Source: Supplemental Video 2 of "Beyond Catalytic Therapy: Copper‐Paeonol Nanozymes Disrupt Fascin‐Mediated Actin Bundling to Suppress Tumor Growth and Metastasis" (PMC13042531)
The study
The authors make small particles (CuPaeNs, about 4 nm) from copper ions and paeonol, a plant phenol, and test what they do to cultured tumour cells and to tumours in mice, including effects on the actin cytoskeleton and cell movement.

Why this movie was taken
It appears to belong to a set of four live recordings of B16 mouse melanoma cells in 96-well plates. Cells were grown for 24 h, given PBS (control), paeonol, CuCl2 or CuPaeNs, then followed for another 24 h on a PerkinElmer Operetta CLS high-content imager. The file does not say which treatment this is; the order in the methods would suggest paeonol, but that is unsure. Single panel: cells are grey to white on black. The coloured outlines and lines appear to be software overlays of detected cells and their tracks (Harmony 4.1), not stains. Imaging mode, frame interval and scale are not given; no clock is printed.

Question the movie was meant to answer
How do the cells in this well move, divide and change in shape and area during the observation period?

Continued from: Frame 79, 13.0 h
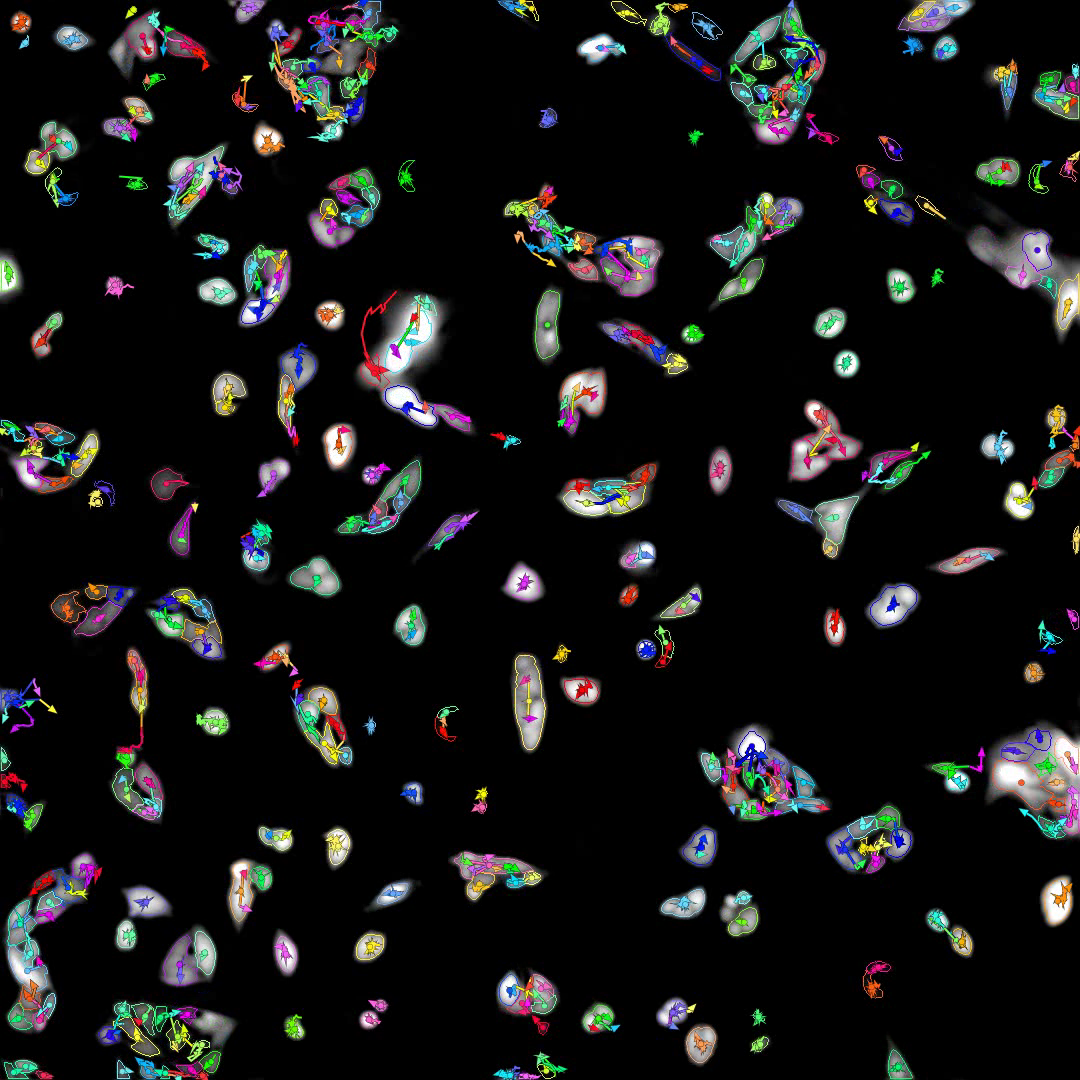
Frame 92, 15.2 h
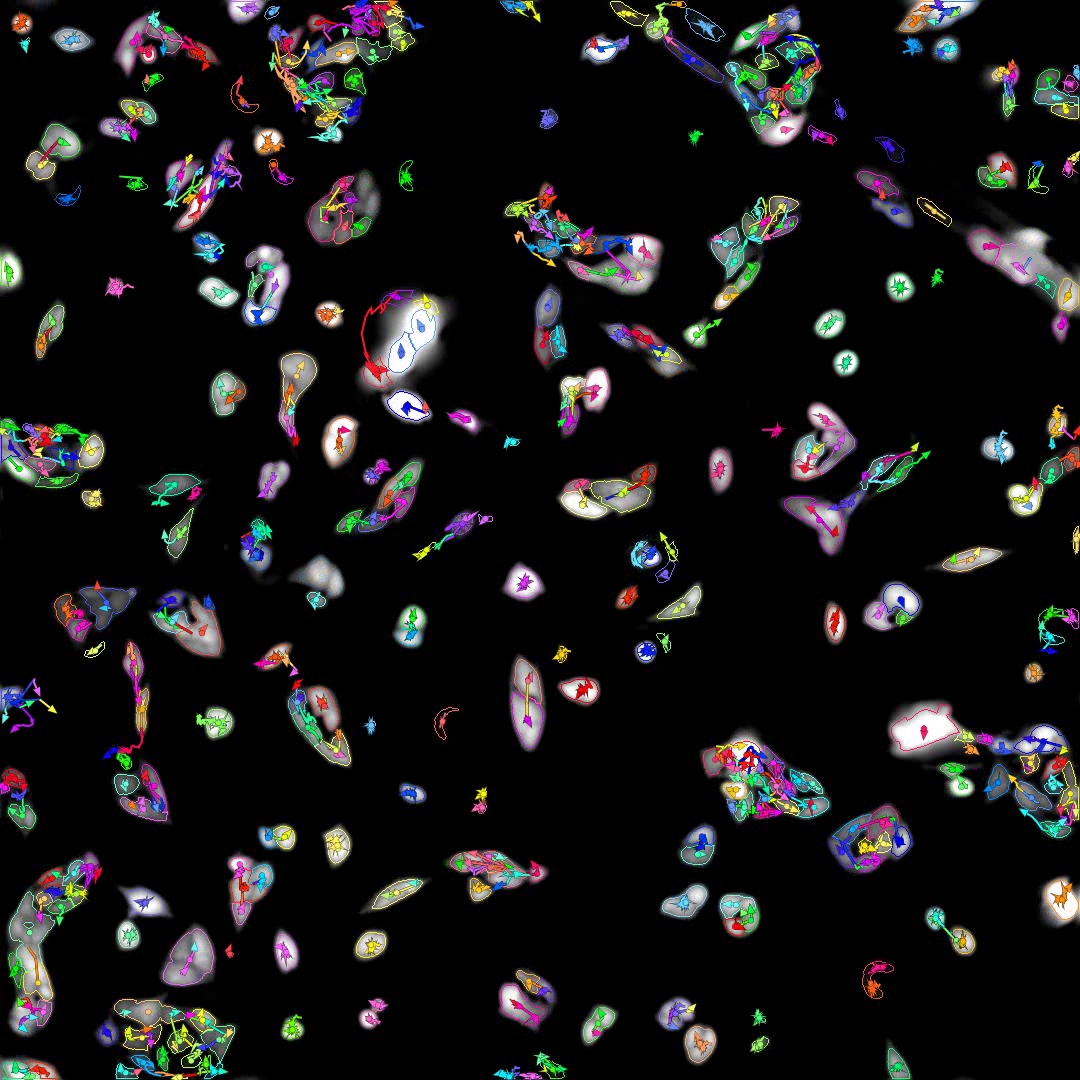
Cells inside small groups keep rounding and splitting while loose material swings away from the edge cluster. An isolated lobed body dims at 13.3 h except for one part that is round and very bright; two bright bodies replace that part by 13.7 h, and by 15.2 h three bodies surround a small gap. One member of a tight group dividing fits this order, with blebbing the main alternative. In a large upper-left cluster a cell stays round and bright from at least 13.5 h, is a dumbbell at 14.3 h and two separate bodies at 14.5 h, the clearest cleavage in this interval.

The two bodies from the lone spindle remain separate and both elongate, strengthening division. The group below the ring-like cluster stays several lobed bodies around a gap at 15.2 h. The arched, formerly heart-shaped body now has a bright round part beside a paler one, so it was probably several touching cells. Most isolated cells stay put.

The blurred mass leaves the right-edge cluster by 13.3 h, hangs below it by 13.7 h, then swings upward to end joined to it by a thin line of material, as a tethered aggregate moved by the medium would.

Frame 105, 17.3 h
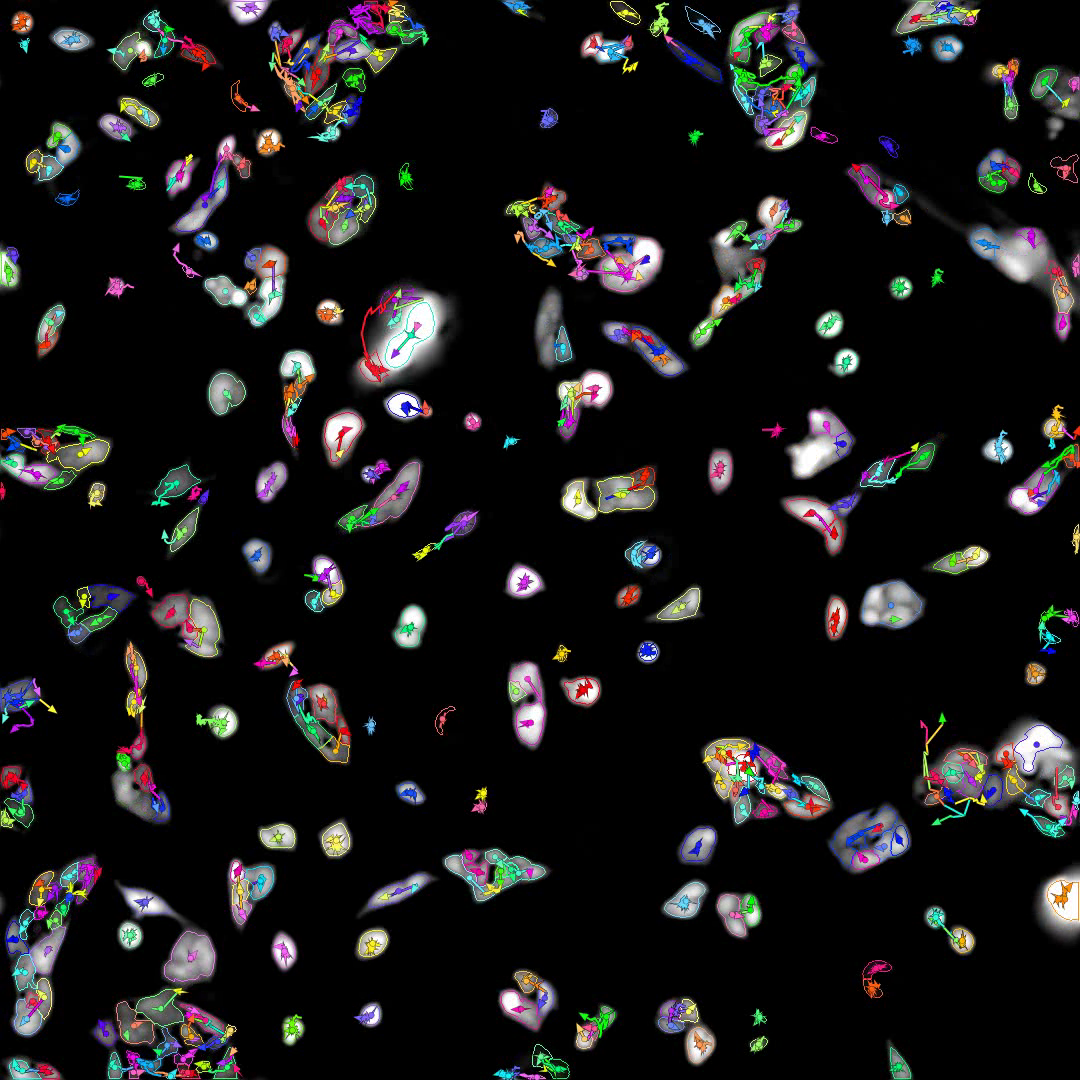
Small groups of attached melanoma cells keep rearranging while crawling little. The three-body group left at 15.2 h first arches around a notch, then by 17.0 h is one broad, dimmer patch with about four lobes, covering roughly half as much area again as at 13.0 h. Spreading of several newly formed, touching cells fits this better than one irregular cell.

Other cells contract late. A long spindle near the middle, already outlined as two parts at 15.2 h, opens a small gap at 17.2 h between a brighter rounded part and a dimmer, lobed one. Neighbouring cells pulling apart would explain this more simply than a new division. In a second, slender spindle one end becomes round and bright at 17.3 h while the rest stays tapered; either one of two touching cells is rounding for mitosis, or an adhesion has been pulled in.

The small ring-like cluster fills much of its central gap, as if neighbours spread inward.

The tethered mass drops onto the small cell below by 17.0 h and becomes dimmer and textured, suggesting settling; another bright mass swells over the adjacent cluster, probably loose material again.

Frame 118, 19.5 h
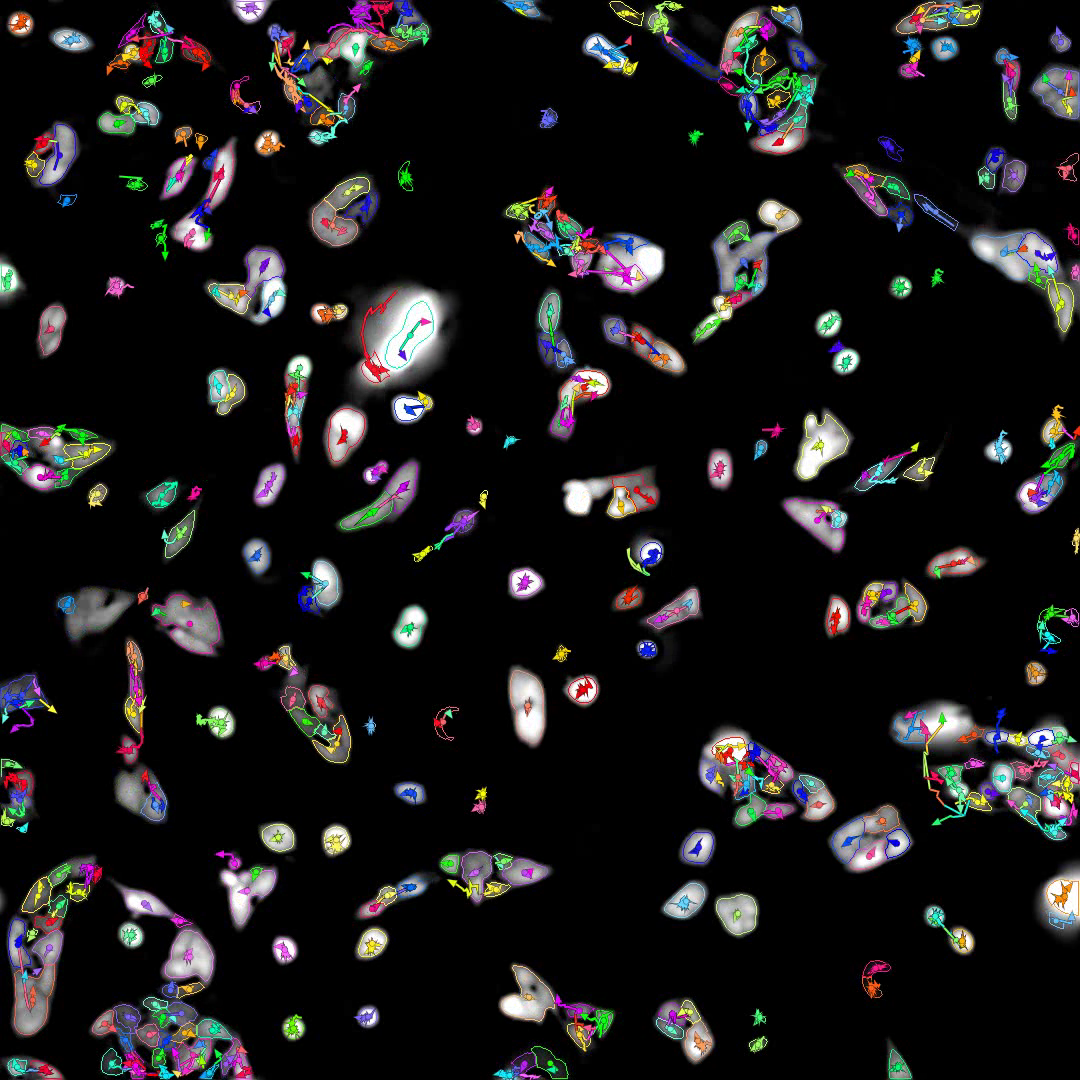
Rounding passes from cell to cell within small groups, and touching cells alternately part and pack together. In the slender spindle the bright end is most compact at 17.5 h and lengthens by 17.7 h; the opposite end then turns round and bright at 18.2 h, before the whole evens out by 19.5 h. Two touching cells rounding in turn, perhaps to divide, fits better than one cell retracting.

The broad, lobed patch opens gaps from 17.7 h into a ring of four or five bodies, so it was several cells. The opposite happens elsewhere: the pinched long spindle closes its gap by 18.5 h and becomes one smooth, brighter body, and the group below the ring-like cluster, three bodies at 17.3 h, ends as one smooth rounded mass. Neighbours pulled tightly together would thicken and hide their borders. A three-armed group of spindles fills the space between arms into one triangle by 19.2 h while one arm shortens to a small bright body.

The suspended mass swells over the right-edge cluster by 18.0 h, clears by 18.5 h, then lies above it by 19.2 h. It had therefore not settled; many small bodies are now visible beneath it.

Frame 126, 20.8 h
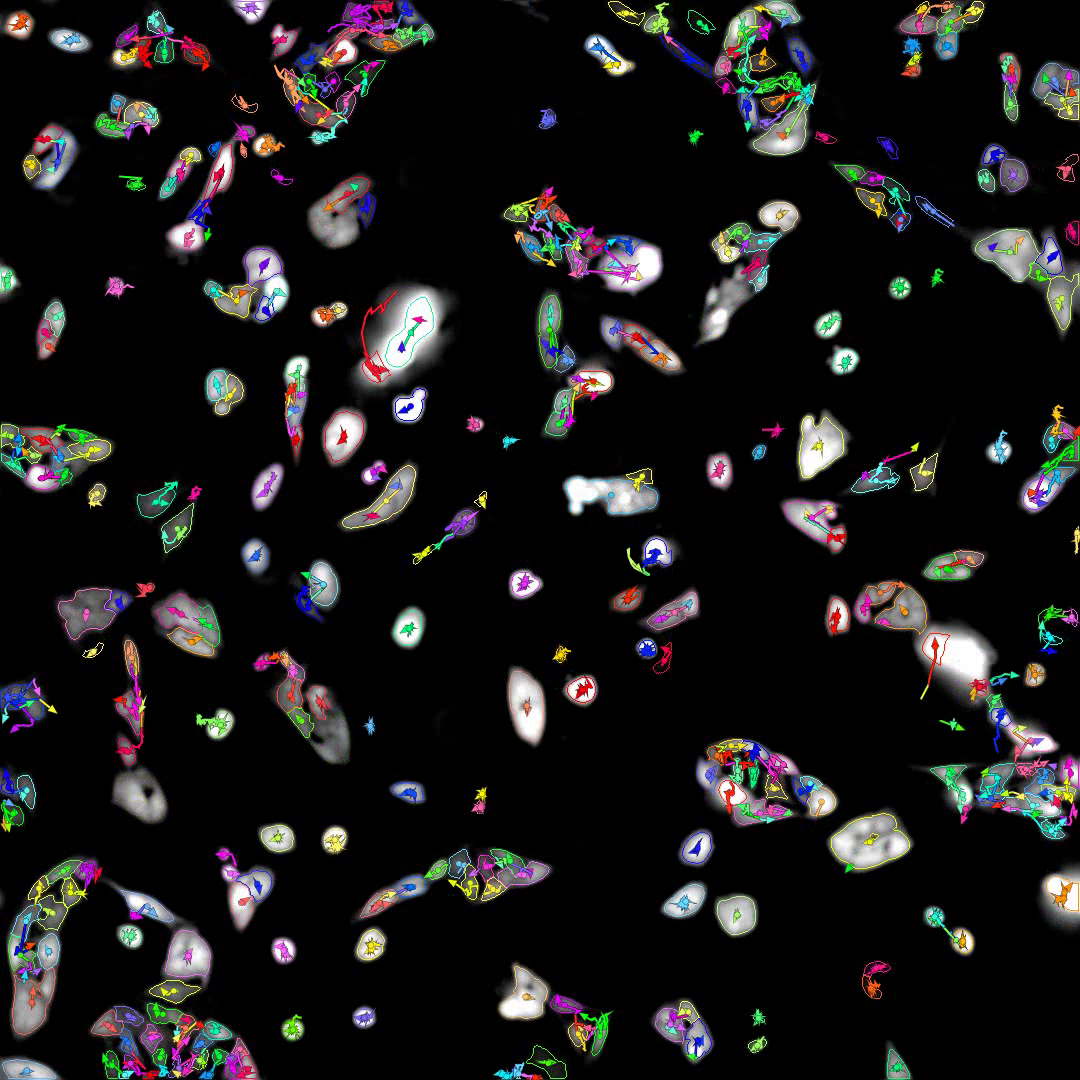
The loose aggregate is still anchored to attached cells, and it acts like a tethered float. It inches upward from the right-edge cluster until 20.3 h, then swings farther out by 20.7 h and ends beside the small ring-like group. A chain of small bodies spans the space to the cluster, perhaps cells or debris held by cell-cell adhesion. Medium movement explains this better than crawling.

Attached cells mostly reshape in place. In the large group to its left, a bright rounded body shifts from the upper edge to the lower left while a central gap opens, consistent with loosely held cells sliding over neighbours. The small ring-like group widens into a broad, dim sheet on one side by 20.8 h, probably by spreading. The slender spindle, whose ends rounded in turn, now carries two or more outlines divided by darker seams, which supports division there.

The long spindle that had pinched stays one smooth, bright body. Another short group near the middle becomes brighter and knobby at one end while remaining joined, so contraction or blebbing is likelier than a completed division. The broad body below the large group alternates between one and several outlines, which is segmentation, not division or fusion.

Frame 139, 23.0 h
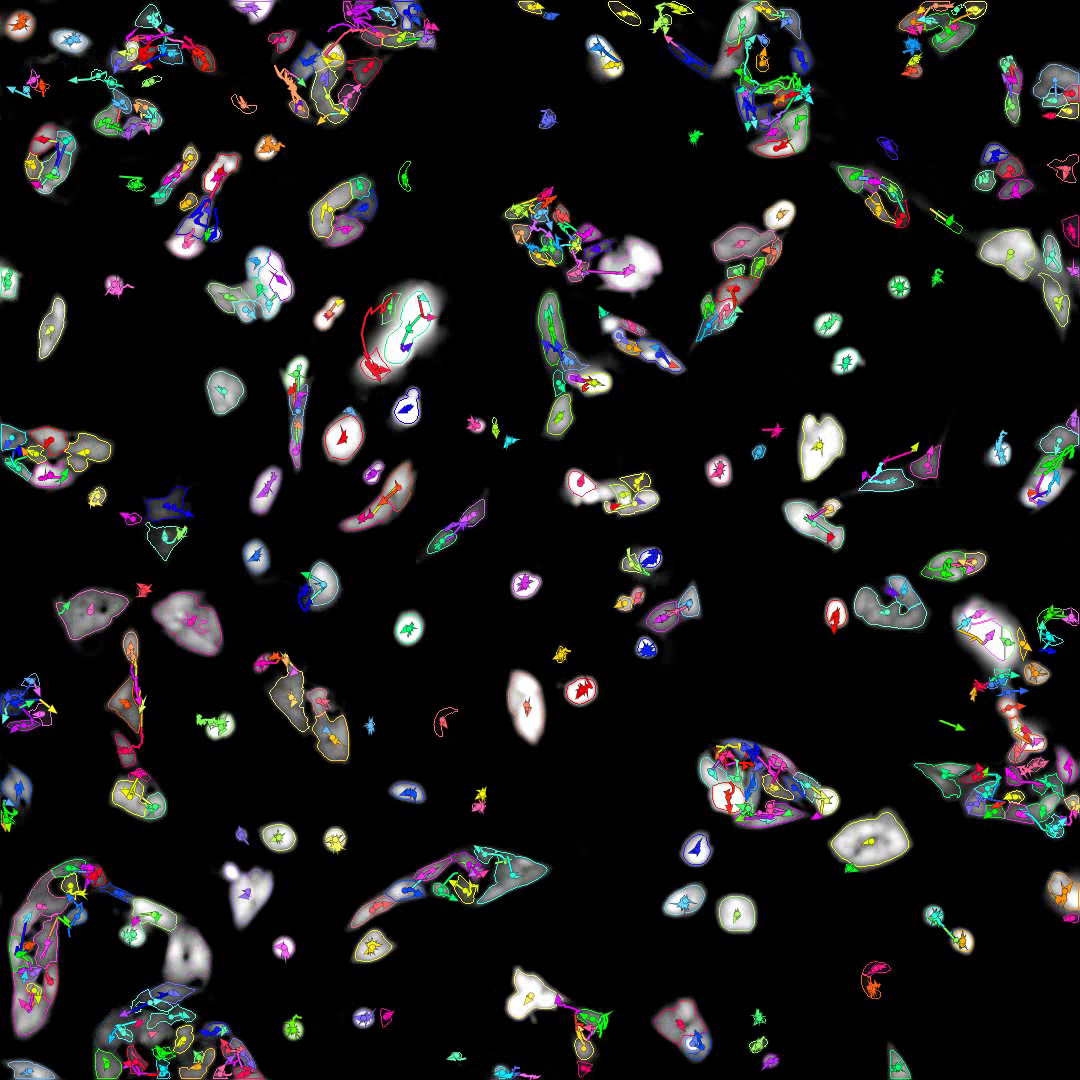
Tension and adhesion keep pulling apart and reshaping small groups of attached cells, while most isolated melanoma cells stay put. The small ring-like group opens its upper edge between 21.5 and 22.3 h, ending as a notched C; a neighbour-to-neighbour contact probably gave way, so its broad sheet was not a lasting spread state. In the large group to its left, the rounded cell at the right end draws out into a taper by 22.0 h, consistent with renewed grip and pulling, and the cluster's outline becomes more triangular.

The loose aggregate hangs in place until 22.0 h, then swings back toward the right by 22.3 h and becomes smaller and more textured. The chain of small bodies below it straightens with it, supporting a real mechanical tether.

The slender spindle shows clear dark seams by 21.2 h and ends outlined as three parts, so several cells now occupy its place; division there is the likeliest reading. The knobby group near the middle ends with a clearer round cell beside angular neighbours, which could be a cell rounding up or contracting unevenly.

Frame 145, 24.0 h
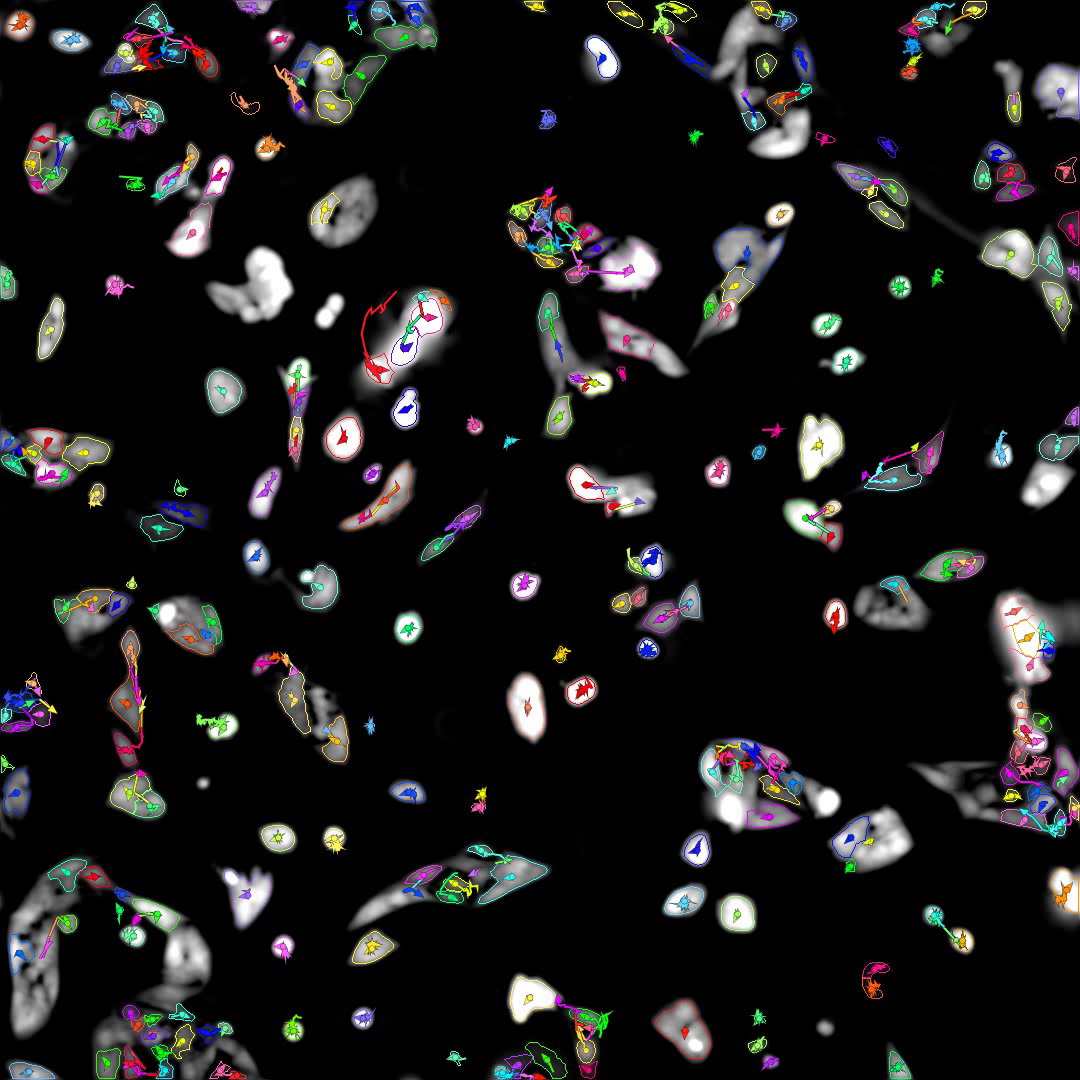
Local remodelling without much travel continues to the end: most isolated melanoma cells stay put, so their adhesions hold while edges change. The two thinly spread, angular cells left of centre, which came from the 11.5 h split, draw out into roughly parallel, elongated bodies, consistent with protrusion and contraction along a shared axis. They have stayed separate, flat and motile-looking, as two living daughters would. The broad body below the large group becomes squarer by 23.2 h and ends with dark internal gaps, as expected of the several touching cells that made the earlier ring.

The rounded cell at the large group's right end is bright and compact at 24.0 h, so I probably overread its taper as lasting grip. In the short group near the middle, the round cell still touches its dimmer neighbours.

The loose aggregate holds its tilt until 23.3 h, then swings upright to the right by 23.5 h and stays above its chain, again behaving as tethered material. Many outlines vanish at the end although the cells remain, so that is lost detection, not cell loss. With treatment unknown, none of this behaviour can be called a drug effect.

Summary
B16 melanoma cells hold the well floor through adhesions while actin-driven protrusion and myosin contraction, known from other work, probably reshape them. Most isolated bodies stayed near their starting places for 24 h. Many were not single cells: when they loosened, two to five touching bodies appeared, then packed together again.

Cells in clusters moved more, sliding along neighbours and opening and closing gaps. Several groups became rings or arcs, and clusters in the lower left built a continuous arch by 24.0 h.

Division-like sequences recurred, often with a bright rounded stage followed by two bodies: a round pair gave four at 0.3–0.7 h, a compact body gave four at 8.2–9.3 h, and cells in clusters split at 8.0 and 14.3–14.5 h. A spindle split at 11.5 h left two separate cells to the end. Other groups became smooth, bright masses. A loose aggregate near the right edge swung on a chain of small bodies from the start.

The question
The movie answers this partly. Movement was mostly local reshaping and sliding, with little sustained crawling by isolated cells. Divisions probably occurred throughout, but there is no DNA marker and blebbing is not excluded; daughters stayed together, so one outline can hide several cells. Covered area rose about 1.6-fold between 1.3 and 23.8 h, whereas the three sister recordings rose about 2.4- to 2.8-fold and ended crowded. This well therefore expanded least, and cells kept their places more over 4 h intervals. That makes it probably a growth-restricted arm rather than the PBS control, but the file does not say which treatment. Outlines and drifting aggregates make per-cell areas and tracks unreliable.

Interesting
1. Weak expansion despite divisions. Published doubling times for B16 sublines are 17–24 h (PMC3750233). Divergence from two sister wells grew from about 8 h onward. Slower cycling, cell death balancing division, or daughters packing instead of spreading would fit. I am confident in the difference, not the cause. Count nuclei with H2B-GFP, add a caspase reporter, and compare identified wells.

2. Compaction. A triangular body near the middle shrank by about a quarter and brightened by 24.0 h; a long vertical group kept its area but became smooth and nearly twice as bright. The spindle that split at 3.2–3.7 h rejoined, was small and round by 7.0 h and stayed so to 24.0 h, far longer than ordinary mitosis. Weak adhesion, arrest or dying would fit; a focus change could add brightness. Use paxillin imaging, phospho-histone H3 and a caspase reporter.

3. Rings and arches (7.0–24.0 h). Daughters and neighbours may keep end-to-end contacts while contractility pulls gaps open, or may follow a pattern in the substrate. I am confident in the shapes, not the cause. Label cadherins and F-actin, inhibit myosin II, and compare coatings.

